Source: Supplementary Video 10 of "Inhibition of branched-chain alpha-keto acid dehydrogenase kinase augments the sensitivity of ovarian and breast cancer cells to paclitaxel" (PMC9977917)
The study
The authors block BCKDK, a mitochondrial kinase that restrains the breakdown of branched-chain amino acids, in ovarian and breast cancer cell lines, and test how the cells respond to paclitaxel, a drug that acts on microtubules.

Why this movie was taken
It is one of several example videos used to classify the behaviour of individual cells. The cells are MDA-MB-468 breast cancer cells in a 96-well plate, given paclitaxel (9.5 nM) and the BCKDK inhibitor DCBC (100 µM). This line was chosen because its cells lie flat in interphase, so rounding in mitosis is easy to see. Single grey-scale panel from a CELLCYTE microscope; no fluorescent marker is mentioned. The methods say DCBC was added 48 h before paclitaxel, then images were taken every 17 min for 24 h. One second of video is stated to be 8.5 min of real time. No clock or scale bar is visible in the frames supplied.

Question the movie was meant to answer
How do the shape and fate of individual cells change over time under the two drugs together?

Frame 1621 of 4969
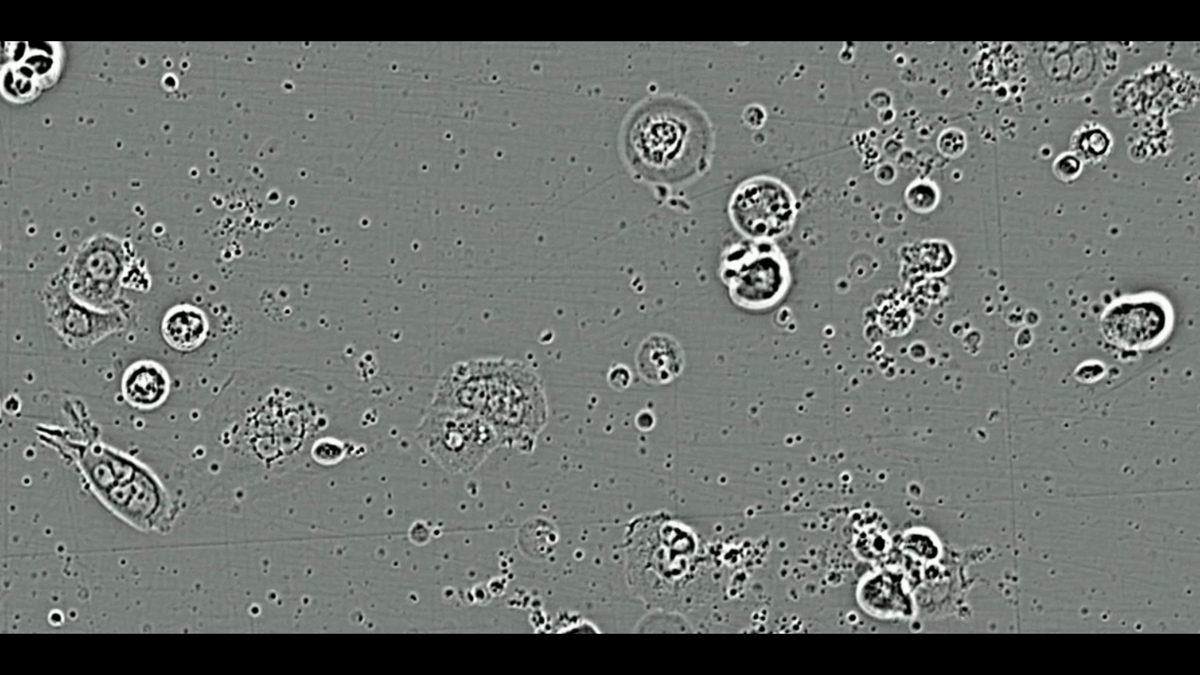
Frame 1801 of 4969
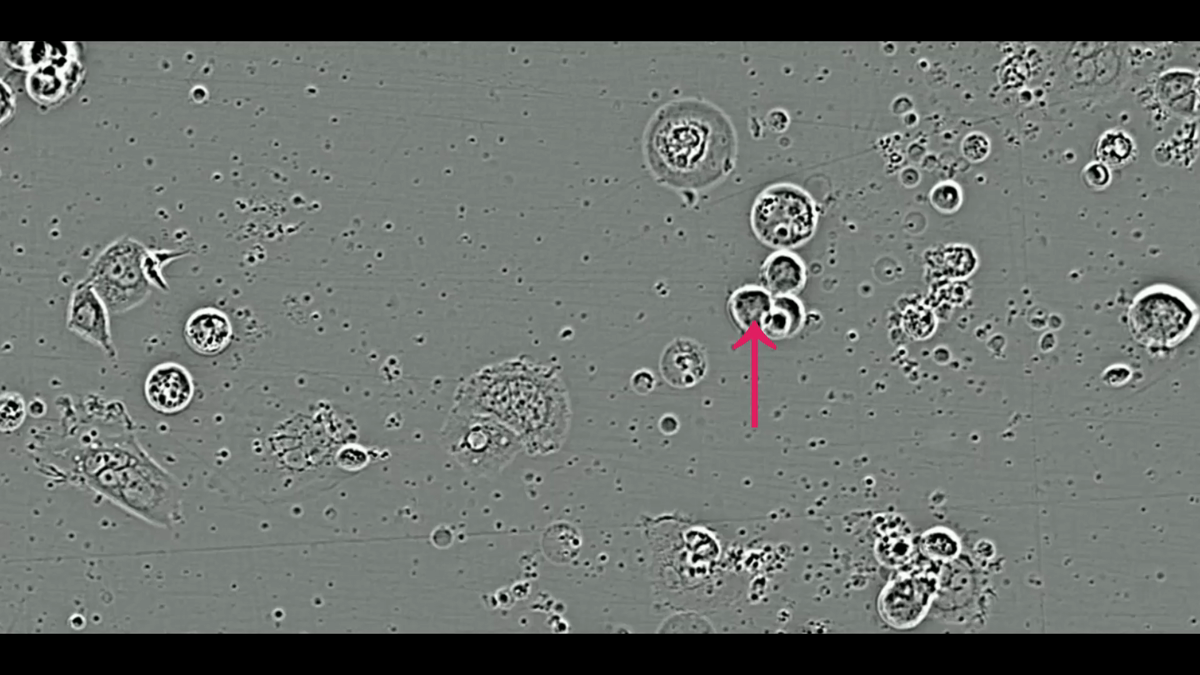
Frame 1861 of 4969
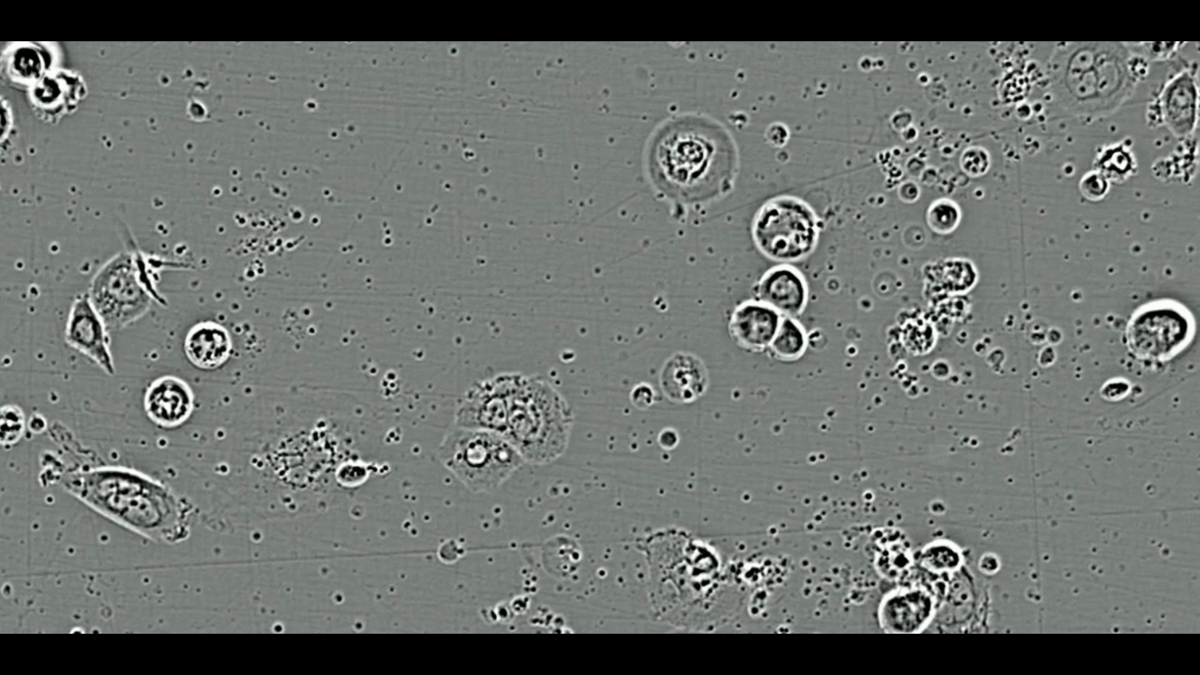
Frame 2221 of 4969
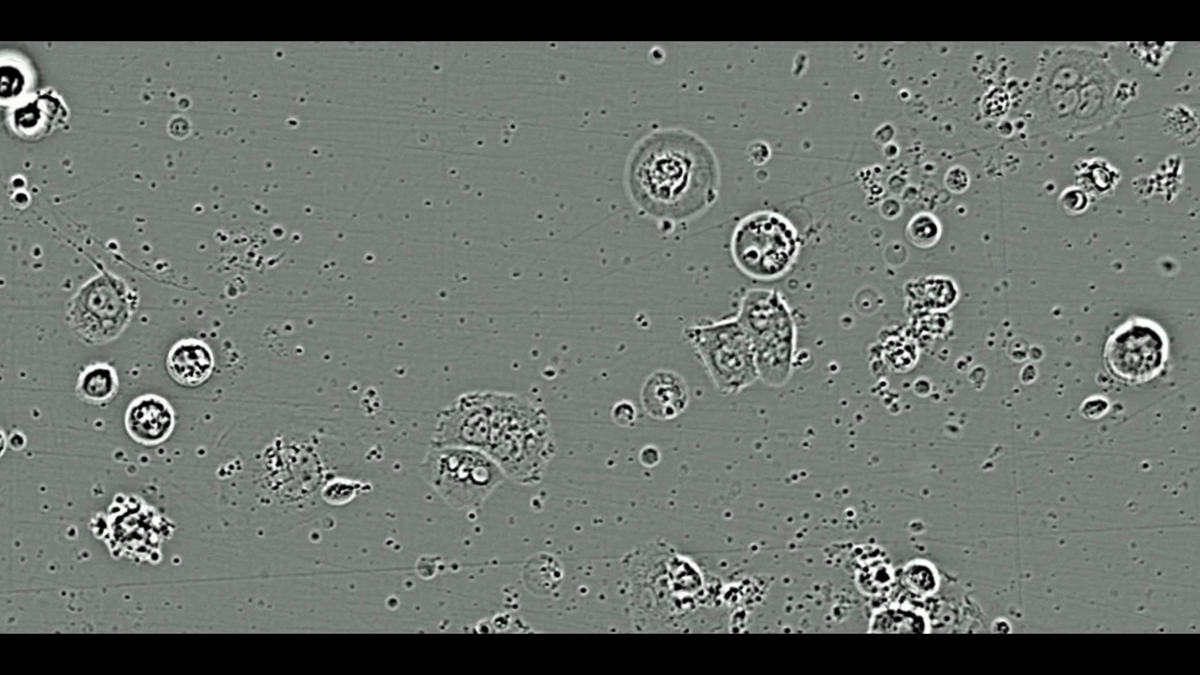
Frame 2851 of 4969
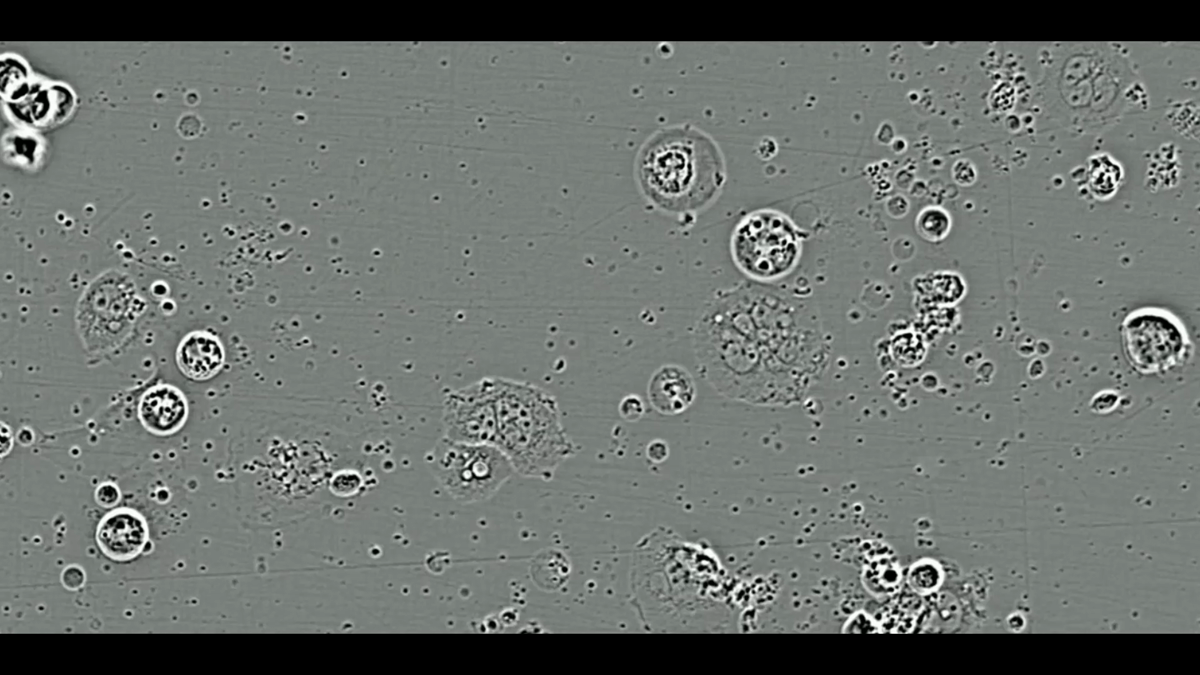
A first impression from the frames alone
A three-way cleavage is undone one border at a time, leaving one cell. Seen: the cell becomes a rosette of lobes, resolves into three smooth bodies with crisp borders, two merge by about frame 2126, and the last border disappears between about frames 2693 and 2835, hours after the products have flattened. Known: paclitaxel can cause multipolar spindles, and multipolar divisions often fail cytokinesis. Inference: the two borders were lost by different routes, early furrow regression and then late abscission failure or fusion. A low-frame-rate score of rounding then re-flattening without division would hide an actual cleavage attempt.

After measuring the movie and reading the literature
A three-way cell division undone in two steps
One drug-treated breast cancer cell (1 of 1 followed) split three ways, two parts rejoined after just over an hour and the last visible border faded about four hours later, although the paper's label for this movie says its cell did not divide.

Under paclitaxel and a BCKDK inhibitor, the one arrowed MDA-MB-468 cell cleaves into three bodies and then returns to one visible outline. None of five other movies shows the full sequence. No membrane, midbody or chromatin marker exists, so shared cytoplasm and mechanism are untested.

The file contains 83 real images, 17 min apart, padded with repeats. The cell is multinucleate while still flat. It rounds at f604, becomes a rosette at f1684, about 5 h later, and is three smooth bodies at f1747. Two are one by f2044. Their border scored 137-174 grey levels before and 67 at the merger. The remaining border persists while both products flatten, shortens from one end at f2701 and f2764, and is not seen from f2827, about 5 h after cleavage. One outline with clustered nuclei lasts about 10 h more.

The second loss is less secure. A strict score of its lower part drops from 18-30 to 4-9 across that moment, but rises again later beside a nuclear edge. Two other scores separated it poorly. A neighbouring border that stayed visible by eye also dipped and recovered. The case therefore rests on consecutive aligned images. General focus loss is unlikely, because nuclei and debris stay sharp.

The likeliest explanation is failed multipolar cytokinesis in a polyploid cell, each link failing at its own time (about 73%, inferred). Fusion of separated sisters (about 13%) and a merely faded border (about 12%) remain. The first reader's two different routes are not supported: only the timing differs. In the same field a group of three lost one border early and kept another for about 14 h, but its origin precedes the movie. A touching pair elsewhere kept its border for about 8 h.

The source paper reports reversed cytokinesis and calls it rare in this line. Its supplement lists this movie as re-flattening 'without dividing', which does not fit the three-body stage. Its plots give about 2% reversed cytokinesis for this treatment, and 2 of 100 cells in the fate map. I could not match this cell to a row, so any effect on counts is unknown. One other movie with that label did look uncleaved.

Fusion of two of three daughters after tripolar division is published, as is partial cytokinesis failure under paclitaxel-class drugs. What is left is one marker-free example of a two-step full return, and a mislabelled movie.

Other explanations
1. Fusion of fully separated sisters, about 13%. For: the second pair had flattened with a crisp border for about 3.7 h. Against: fusion is rare in unheated cell pairs (0.2-0.4%), and two mergers are needed. Not excludable without a midbody or dye marker.
2. Border faded or cells overlapped, so two cells remain, about 12%. For: second-border score is weak, rises again at acq 57-67, and a neighbouring retained border dipped to 31-57 and recovered. Against: the border shortens from one end while nearby detail stays sharp; no border is seen again by eye in about 10 h (sampled every second image after acq 50); one outline with packed nuclei.
3. Deep blebbing of one arrested cell, about 2%. For: the acq 28 rosette resembles blebbing. Against: each body is smooth, lasts at least 4 images and spreads; a flat border lasts hours.
4. Splicing or duplication artefact: rejected. Repeats are regular and the field is continuous.

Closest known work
Nearest: PMC3071733 (opened, passages read). Chrysotile-treated cells; tripolar divisions give three daughters linked by two midbodies, two of which can fuse; a four-way division merged to two. Same: multipolar cleavage with selective merging. Differs: not followed back to one cell in the passages read.
PMC10602348 (opened, passages read). Low-dose paclitaxel and other microtubule drugs; about 37% of tripolar divisions give three daughters, and partial cytokinesis failure often gives two. Same drug class and first step. Differs: no late second loss in the passages read.
PMC6721694 (opened, passages read). Heat stress; cytokinesis failure and fusion make polyploid cells that divide multipolarly. Differs: trigger and two-cell events.
PMC4891019 (not opened): chrysotile, abscission failure and cytokinesis regression, the likeliest place for an earlier report. PMC9957731 (not opened): multipolar endomitosis in giant cancer cells.
Left as new: the two-step return of one three-way cleavage to one outline, hours apart, in one cell, and the mismatch with the movie's label.

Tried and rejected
A ridge-path score failed on the late border, and its window on the neighbouring group was misplaced. A continuity-demanding line detector worked for the first border but only weakly for the second; the neighbouring retained border also dipped in it. A two-sided strict version separated acq 41-46 from 47-54 for the lower border but rose again later, and did not separate the upper part. MOESM11, also labelled flat-round-flat, shows rounding and flattening with no visible cleavage in sampled images. A flat touching pair in MOESM13 keeps its border for about 8 h, though it looks shorter at the end. Matching the arrowed cell to a row of Fig. S19 failed.

